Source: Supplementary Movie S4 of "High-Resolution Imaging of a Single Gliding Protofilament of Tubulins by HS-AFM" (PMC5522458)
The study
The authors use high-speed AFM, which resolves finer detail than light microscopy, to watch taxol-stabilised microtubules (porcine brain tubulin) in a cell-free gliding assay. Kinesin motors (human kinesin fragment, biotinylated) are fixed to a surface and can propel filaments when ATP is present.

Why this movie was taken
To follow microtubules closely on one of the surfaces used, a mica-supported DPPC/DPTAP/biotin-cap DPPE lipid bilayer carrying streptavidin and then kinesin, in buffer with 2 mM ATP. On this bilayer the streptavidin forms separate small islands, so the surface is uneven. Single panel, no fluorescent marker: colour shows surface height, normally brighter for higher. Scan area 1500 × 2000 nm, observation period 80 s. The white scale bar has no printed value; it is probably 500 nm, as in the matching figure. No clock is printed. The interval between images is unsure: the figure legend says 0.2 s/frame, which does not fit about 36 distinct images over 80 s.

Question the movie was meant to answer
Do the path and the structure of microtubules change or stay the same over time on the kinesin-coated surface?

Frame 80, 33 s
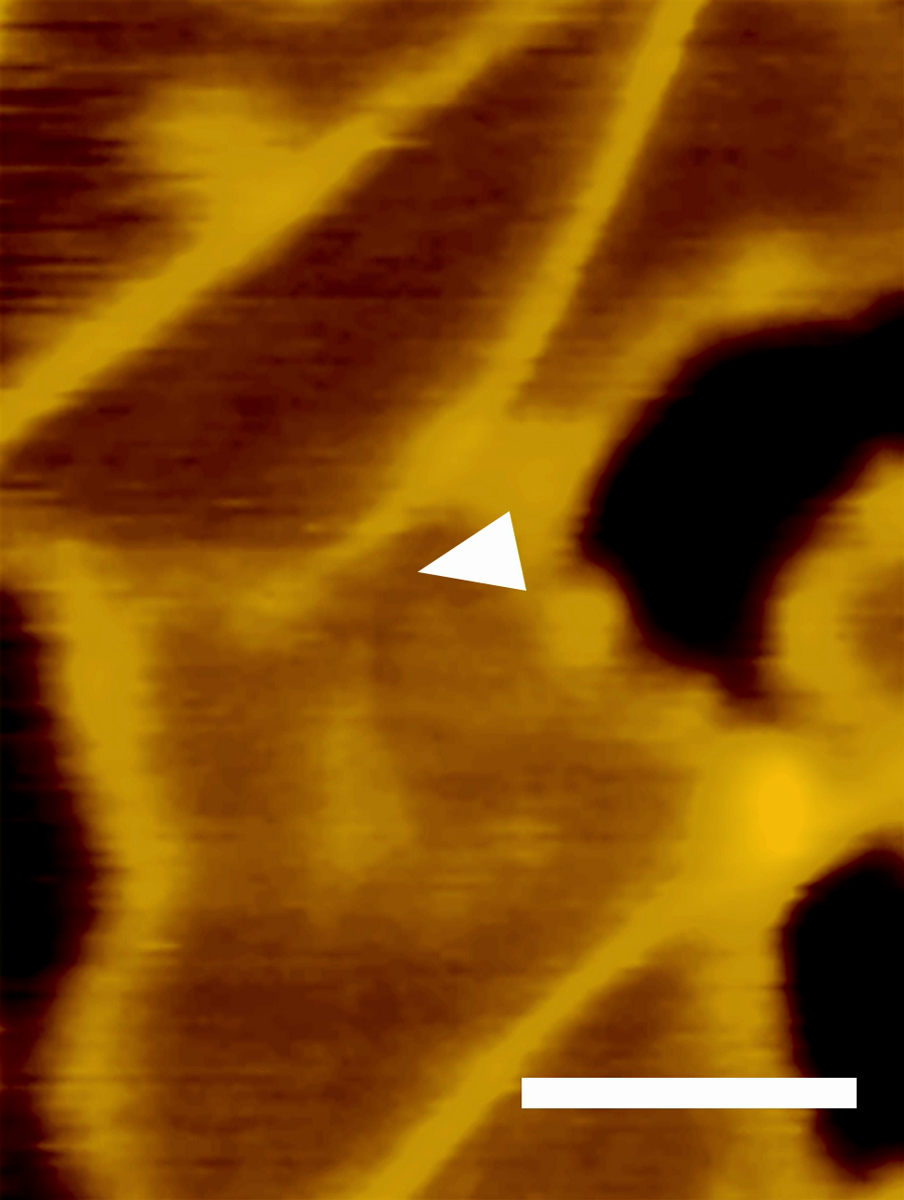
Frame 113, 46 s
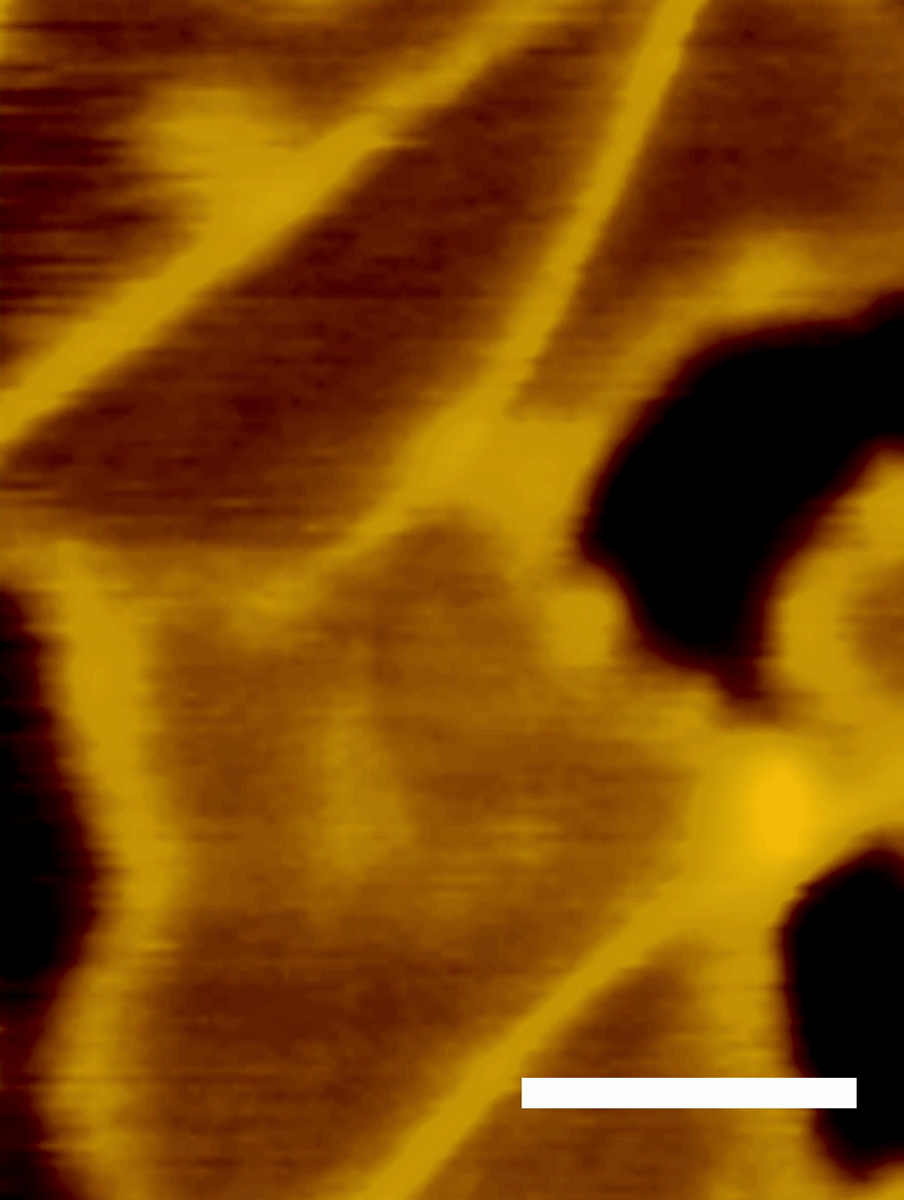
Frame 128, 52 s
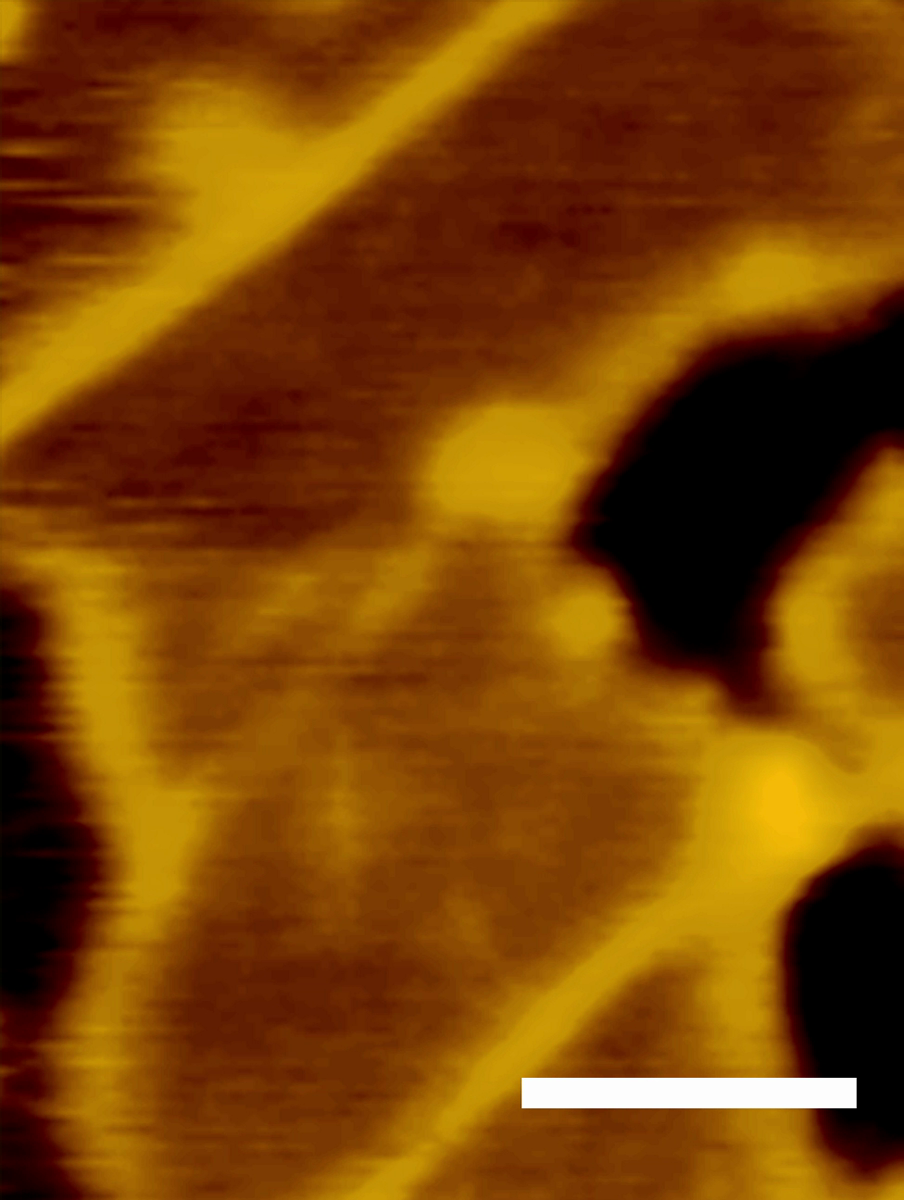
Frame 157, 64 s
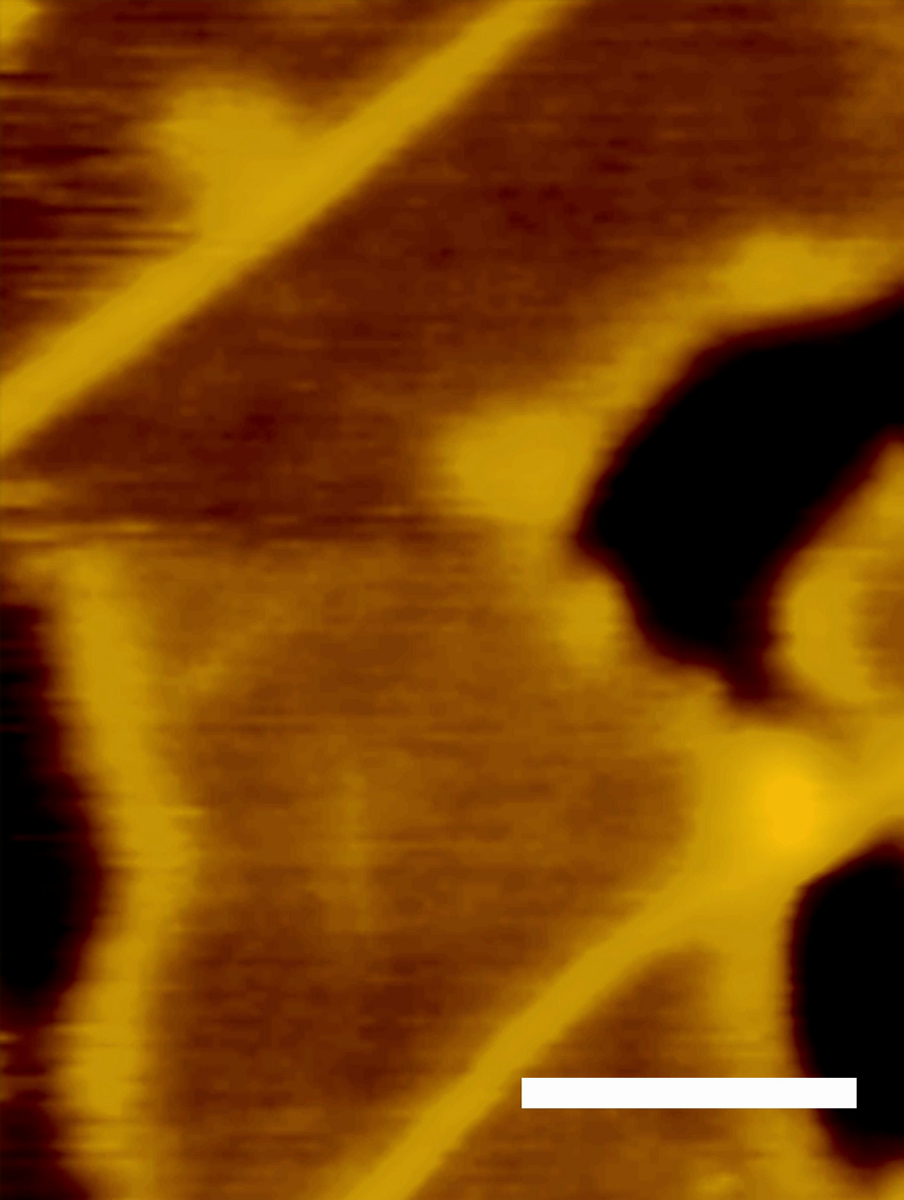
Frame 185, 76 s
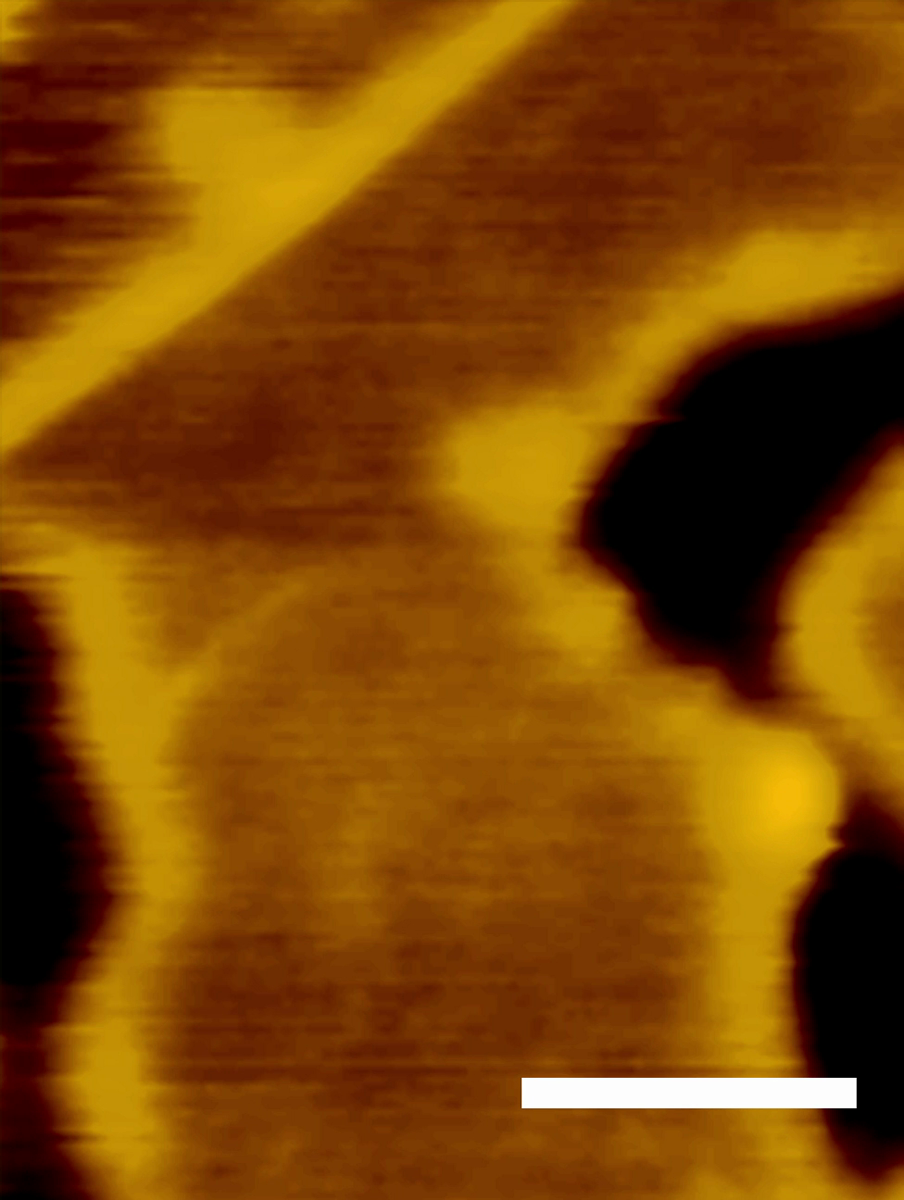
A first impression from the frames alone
A second thin strand shows briefly after the shaft has gone and may itself be gliding toward the band. Seen: at about 52 s a low line runs from below the raised patch to the left-hand band. At about 55 s it is sharper and its upper end seems slightly closer to the band. By about 57 s it is gone, while a bulge where it met the band remains a little longer. Its slope appears shallower than the shaft's at 50 s, so it may not simply be the shaft's old line, as the notes assume. Inference: this could be a second strip of protofilaments, or even a single protofilament, carried by kinesin off the band. A retreating upper end is what rear-last gliding would give; detachment should remove it without shortening.

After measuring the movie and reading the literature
Faint strand is probably the microtubule's departing tail
In one event, a faint line that seemed to be a second thin strand lies on nearly the same track as the microtubule seen one scan earlier, and its rear end keeps moving forward, so it is most likely the tail of that filament gliding away, showing for an untested reason at about half its earlier height or less.

First, what could not be tested: the height loss has no cause shown, the similar fading in Movie S1 was seen by eye only (its measurement failed), and the front end cannot be followed past the band. Everything below concerns one filament in one recording.

A microtubule gliding toward the left band is followed, in the stills, by a fainter line that the first reader took for a second strand on a different slope. The line is real, but the stills skipped a scan. Each AFM scan is held for about four to six movie frames; scan 123 shows the shaft itself lying from the raised patch to the band, with its rear end in view. The later strand follows that track within 13 pixels over most of its length, but is 21-23 pixels off near its upper end in scan 133.

Movie S4 is also an enlarged piece of Movie S1, which carries a clock: 7 of 7 consecutive scans tested match one to one, 5 s apart.

With that clock the rear end sits at about 10, 190, 360-470 (partly hidden), 510 and 800 pixels, and is gone in the next scan. The mean is 56 nm/s, but steps are uneven (47-80 nm/s), and from scan 118 to 123 the front moved further than the rear. The signal contracts toward the band and leaves a last stub in scan 137. So the reader's expectation of a retreating upper end holds, and its refutation test (fixed ends until sudden loss) is not met. The claim of a separate second strand is not supported: the simplest account is the same filament leaving rear end last. That kinesin drives it is inferred; depolymerisation from the rear in the last scans is unlikely but not excluded.

Before the patch the shaft is about as high as other microtubules; beyond it, it is already low in scan 118 and lower and patchy in the last three scans. It may have been stripped to a protofilament bundle, as in an earlier report of half-height bundles (PMC5175155), or be a loosely held tail. One departing filament in S1 seems to fade too, whereas one in S3, on a uniform surface, keeps its height. One against one decides nothing.

Fig. 4a of the source paper ends at scan 123, with an arrow to the band; the parts of the paper read do not treat what follows. The result is mostly ordinary: a microtubule leaving, with an unexplained loss of height. Raw heights and faster scans over the patch would decide.

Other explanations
(1) A separate second protofilament strip, independent of the shaft (first reader): needs a new object on nearly the shaft's line with its end where the shaft's rear was due; about 0.07. (2) Within the best explanation, two causes for the low height that I could not separate: upper protofilaments lost at the patch so that a thinner bundle glides on (about 0.35), or a loosely held, otherwise intact tail that the tip presses or moves (about 0.4). The height past the patch was already low in scan 118, before the strand. No test available (display-scaled heights, no lattice resolution). (3) Fixed residue lost by detachment: its upper end should stay put; it moved from about 500 to about 800 px between scans 133 and 137, though partial detachment from one end would look similar; about 0.08. (4) Depolymerisation from the rear: the front also advanced in scans 118-123, so gliding was then under way, but in scans 128-137 the front is at or past the band and cannot be tracked, so this is not excluded there; about 0.07. (5) Drift, repeated frames or levelling: handled; a levelling step at y about 550 may affect the upper-end position in scan 133 but not the stub; about 0.03.

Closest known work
Nearest: PMC5175155 (opened, passages; VanDelinder 2016): kinesin splits gliding microtubules into protofilament bundles of about half the intensity and height (6.8 against 12 nm above casein, dried), slower than whole microtubules, mostly at leading ends, also off tails. Same: a low gliding remnant is expected. Differs: their bundles curl; this object is straight, on nearly the parent track. PMC5522458 (opened; source): same recording, splitting at the leading end, MT and PF speeds; the tail after the split is not treated. PMC6510761 (opened, passages): height of a gliding microtubule above the surface varies with motor binding; relevant to a loosely held tail, measured optically. Left as new: only a single-event description of a straight tail fading as it leaves, cause unknown. Other papers were search hits only.

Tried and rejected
Searched the left gap for the filament front beyond the band: no clear line; streaks in single scans are at glitch level. Absolute heights in nm: display colours only, so kept relative. Lower filament as internal control: 85-133 units of excess in scans 157 and 161, 66-134 in its last scan (166), gone in scan 171; dimming at the tail is suggestive only. Scripts in checks returned nothing and the template match in a check failed; redone in a check. Measurement of the Movie S1 fading event failed, so it rests on the eye alone.

